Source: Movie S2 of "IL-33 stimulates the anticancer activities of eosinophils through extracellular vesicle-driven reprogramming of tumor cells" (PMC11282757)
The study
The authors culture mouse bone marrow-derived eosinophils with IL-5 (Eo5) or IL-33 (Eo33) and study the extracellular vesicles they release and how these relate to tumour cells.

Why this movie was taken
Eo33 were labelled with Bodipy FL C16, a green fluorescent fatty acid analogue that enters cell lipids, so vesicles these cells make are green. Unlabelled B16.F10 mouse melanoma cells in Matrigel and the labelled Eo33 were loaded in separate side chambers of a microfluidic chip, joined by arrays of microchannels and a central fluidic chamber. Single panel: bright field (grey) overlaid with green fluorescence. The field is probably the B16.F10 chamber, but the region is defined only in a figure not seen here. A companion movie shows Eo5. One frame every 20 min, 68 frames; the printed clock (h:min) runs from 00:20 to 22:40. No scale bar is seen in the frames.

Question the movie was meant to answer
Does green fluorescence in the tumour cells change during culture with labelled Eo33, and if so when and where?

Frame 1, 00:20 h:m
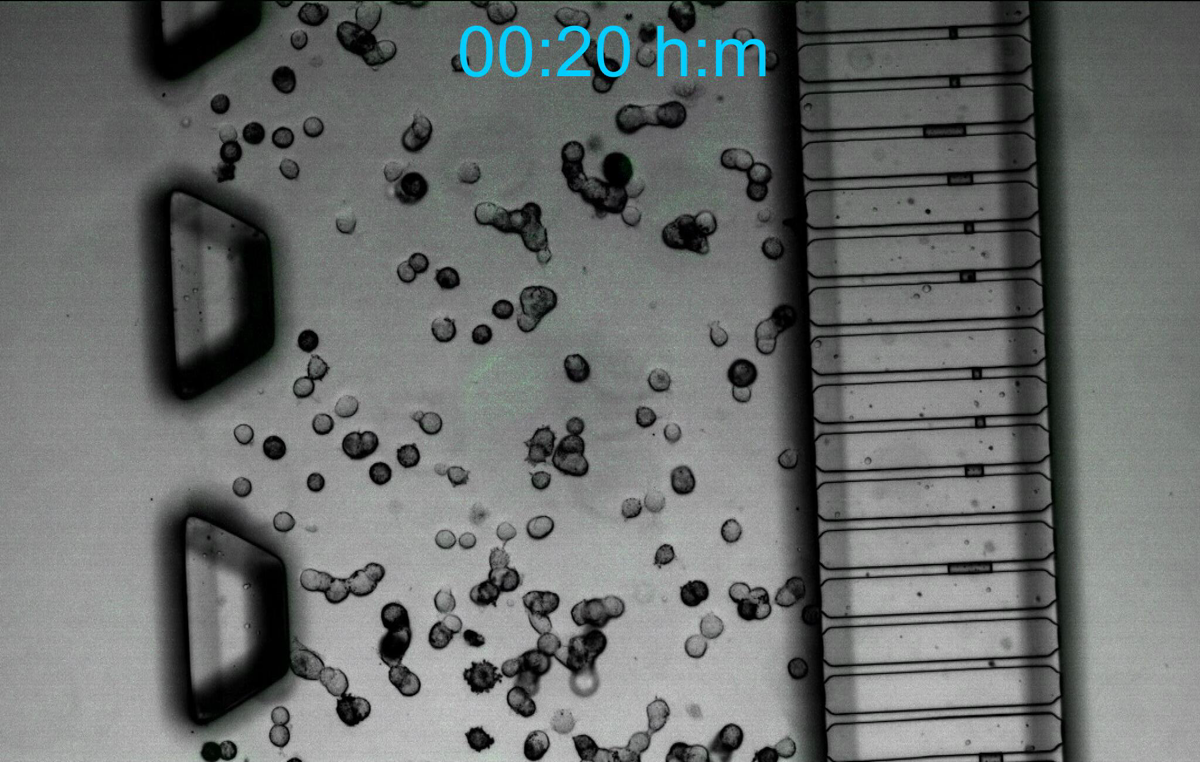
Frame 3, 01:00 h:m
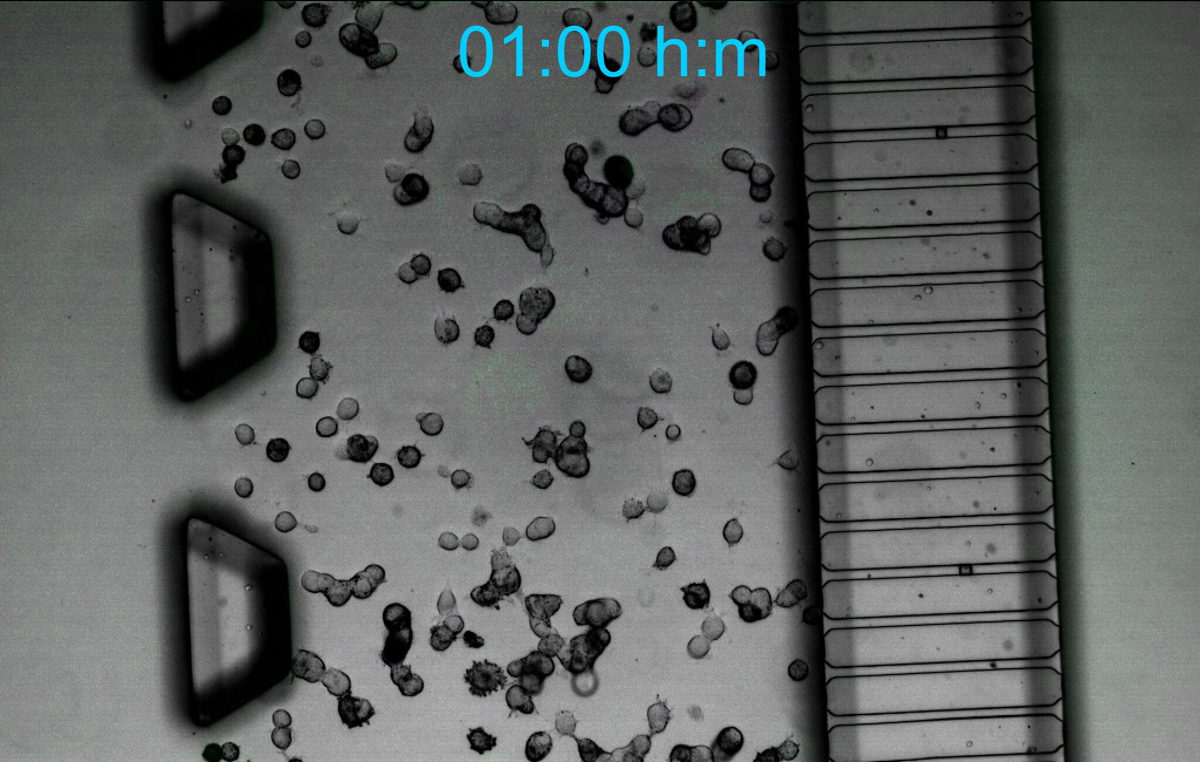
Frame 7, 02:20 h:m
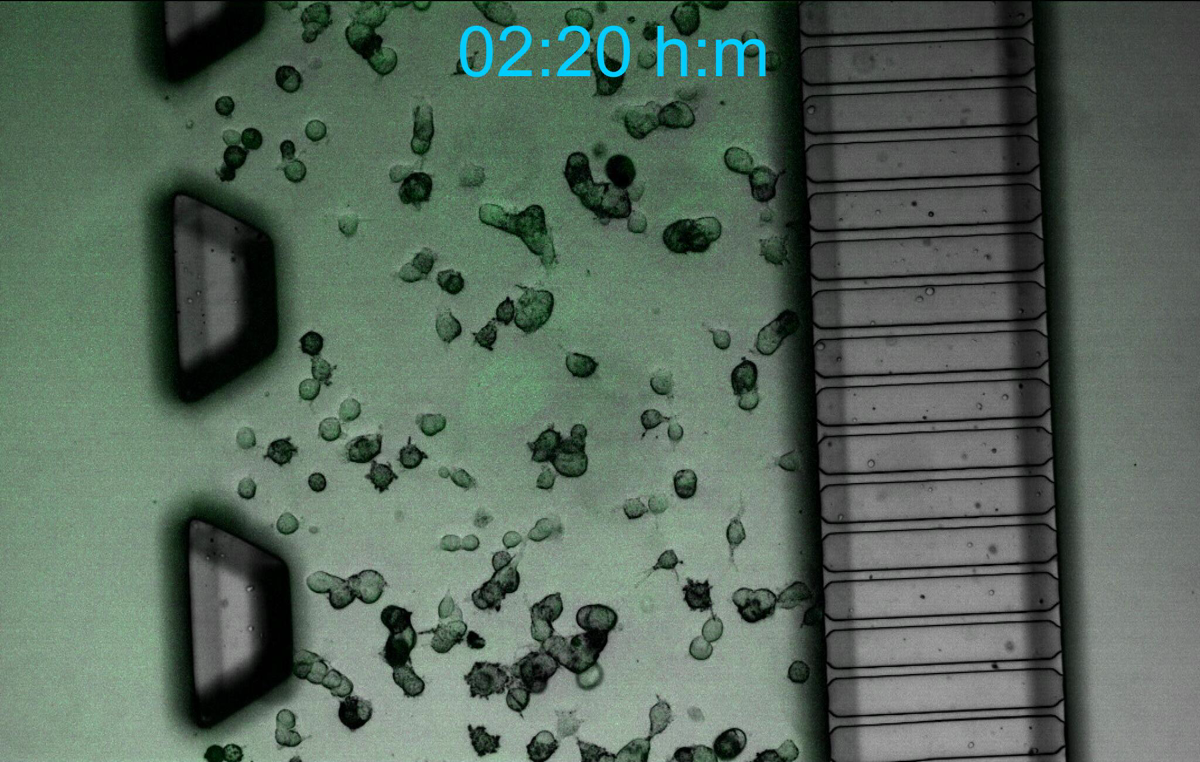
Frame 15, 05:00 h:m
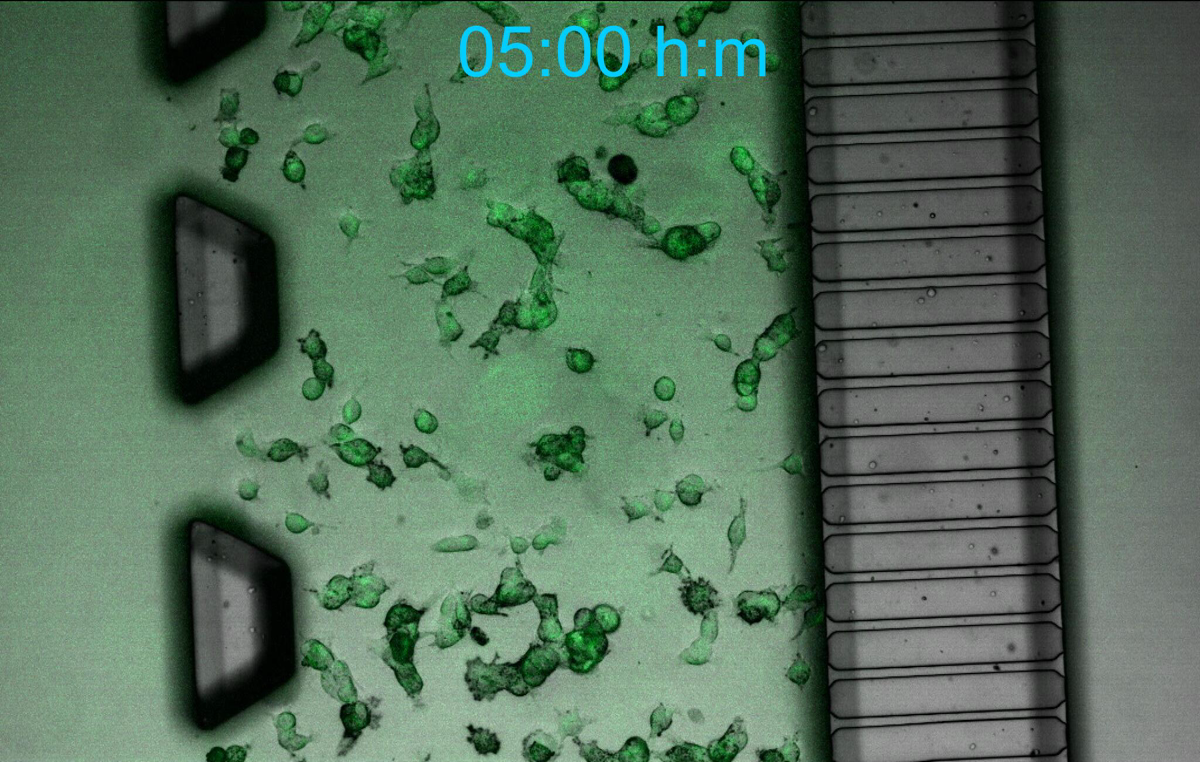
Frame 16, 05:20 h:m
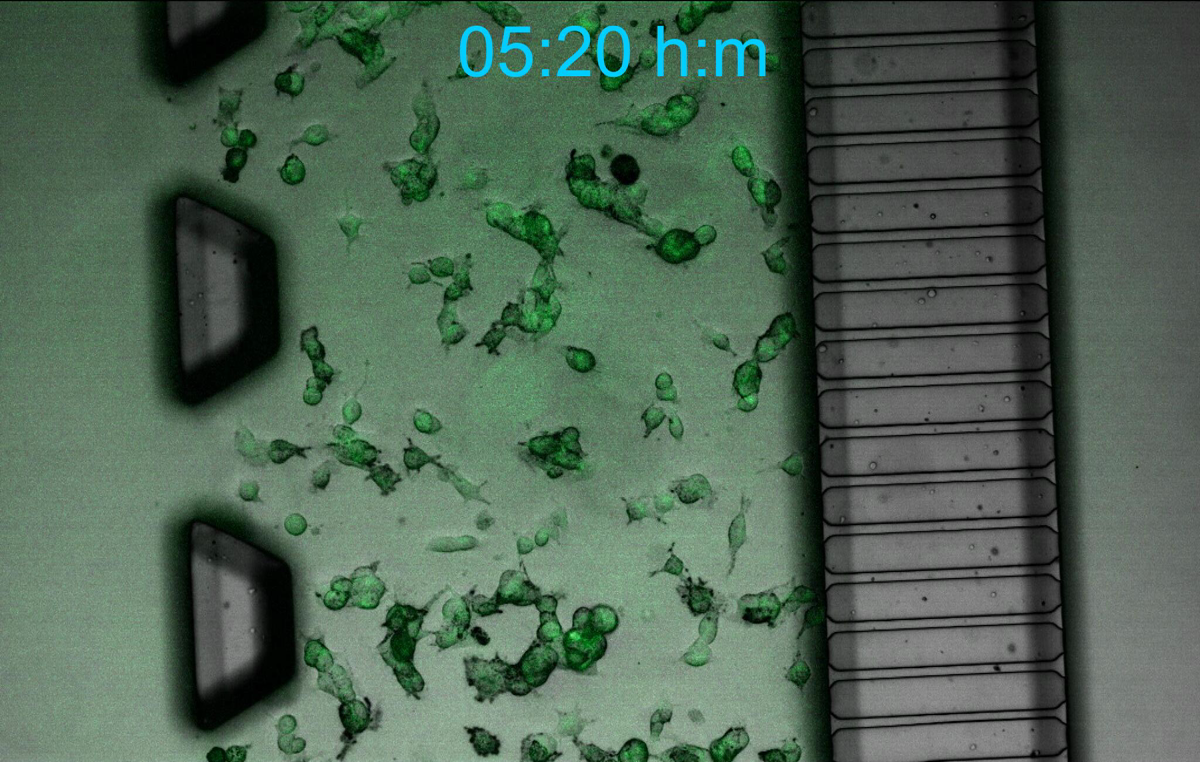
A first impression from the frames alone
Label spreads through the gel quickly but enters cells slowly, a lag of roughly 1.5 h. Seen: labelled haze reaches the microchannel side of the gel by about 01:40, yet at 02:20 the cells are still darker than the gel. A few exceed it by about 03:20 and many by 04:00. Established: free long-chain Bodipy fatty acid usually partitions into cell membranes within minutes. Inference: the fast spread argues against slowly diffusing vesicles, and the slow entry argues against mostly free dye. An intermediate carrier (albumin- or lipoprotein-bound lipid, or vesicles brought by flow) taken up by endocytosis would fit both. A rising supply and optical blocking by cells could also delay visible excess.

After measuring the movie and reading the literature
Apparent dye-entry lag is mostly cell shading
Tumour cells looked darker than the glowing gel for about an hour, but their own signal began to rise with the gel's and the opaque cells lagged most, as they already looked dark before any dye arrived, so the delay is mostly light blocking plus gradual build-up and does not point to a special dye carrier.

What is missing first: there is no free-dye or vesicle-depleted control, and only compressed overlay movies, so the carrier of the label cannot be named.

The first reader saw labelled haze cross the gel by 01:40 while melanoma cells stayed darker than the gel past 02:20, and inferred a carrier that spreads fast but enters cells slowly.

The seen part is right for the average cell. Gel haze rises from 0.4 to 9.5 units between frames 3 and 5; the median object is 2 units below its local gel at frame 5, level near frames 7-8, and 8 above by frame 12.

But darker than the gel does not mean not taking up label. In 22 of 28 tracked objects the signal rises in the same frame as the gel, and in the other 6 one frame later. A fit of shaded haze plus exposure-driven uptake wants no delay (bootstrap limit 0.3 h), and recovers lags of 1 and 1.5 h when these are put in.

Crossing time follows bright-field opacity. At frame 6, 0 of 10 of the darkest third, 2 of 8 middle and 6 of 10 clear objects exceed the gel; by frame 9 it is 8, 7 and 9. The link survives control for size, position and local haze (partial rho 0.58, p=0.003). In the Eo5 movie, 11 of 13 clear and 4 of 13 dark objects exceed the gel in the frame the haze first rises. The strongest control is before label arrives: weak background is already shaded by dark objects (0.72 of gel, 18 of 18 below) and not by clear ones (1.01). One inert opaque ball stays near a quarter of the gel throughout.

Shading does not explain everything. Four of 10 clear Eo33 objects also cross late, delay within the clear third alone is poorly bounded, and a cell's own clearing does not predict its rise. Gradual accumulation from a rising supply must cover the rest. Pigment, scatter and refraction are not separated.

So the lag cannot be used against free or protein-bound dye. The fast spread, apparent 75 um2/s, is albumin-like, but haze also enters from the top and flow is not excluded.

The paper reports >95% labelled B16 cells by 2 h and incorporation by 5 h, without analysing haze or lag. Dye transfer without vesicles is known (PMC5699187). I score the lag as mainly an optical artefact, about 75%.

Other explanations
(1) A true pause of about 1.5 h before entry (as opposed to slow entry): about 7%. Against: zero-delay fit with injected-lag control; onset with the gel. For: a short pause, up to about 0.3 h overall and longer in the clear third alone, is not excluded. (2) No pause but slow first-order uptake of albumin-, lipoprotein- or vesicle-bound label, underlying the shading: about 50%. It beats one fixed cell/gel ratio (squared error 12 vs 136 in S2, 5 vs 240 in S1), although cell spreading could also lift the ratio. Dark cells may also truly take up more slowly: not excluded, but S2 late gain is larger in dark objects (rho -0.44, p=0.02; S1 no relation). (3) Rapid exchange of free or protein-bound dye masked by shading: about 35%; S2 ratio extrapolated to a clear cell is flat within error at 1.26-1.47, f4-f15, but this lies outside the data; in S1 it rises from 1.6-1.9 to 2.75, which is against it. (2) and (3) are alternatives beneath the shading. (4) Fast spread argues against diffusing vesicles: partly fair. A 1-D fit gives apparent D about 3e5 px2/h, about 75 um2/s at about 0.94 um/px estimated from the Fig 2B bar; albumin range and over ten times a 100 nm vesicle (Stokes-Einstein, established). But haze also comes from the top (f5 15.0 top, 5.9-6.8 bottom) and the far side lights sooner than fitted, so flow is not excluded. (5) Frame-wide display gain: cannot create same-frame differences by opacity.

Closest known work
Nearest: PMC5699187 (opened): lipophilic dye reaches cells with protein/lipoprotein fractions without vesicles. Same caution; differs in dye, cells and no kinetics in gel. PMC11282757 (source, opened): same experiment, rapid uptake reported; haze and shading not analysed. PMC4849650 (opened): BSA-complexed BODIPY-C12 enters placental cells within 30 min; different chain and cells. PMC8998828 (opened): EV exchange through Matrigel on chip over 12-72 h; denser gel, other labels. PMC11526431 (opened): EVs in collagen partly immobile, mobile peak near 1 um2/s; different gel. Left as new: only the measurement that the lag in this movie depends on cell opacity, a technical point.

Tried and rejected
Fixed cell/gel ratio over the whole window (large misfit). Delayed-uptake fits (no support). Diffusion as sole transport (top-bottom gradient and early far-side signal). Within-cell clearing as the cause of the rise (not significant). First location of the opaque ball was wrong, redone by segmentation. One script failed on syntax and was rerun. Absolute brightness after frame 15 not interpreted because all regions jump together by about 20%.

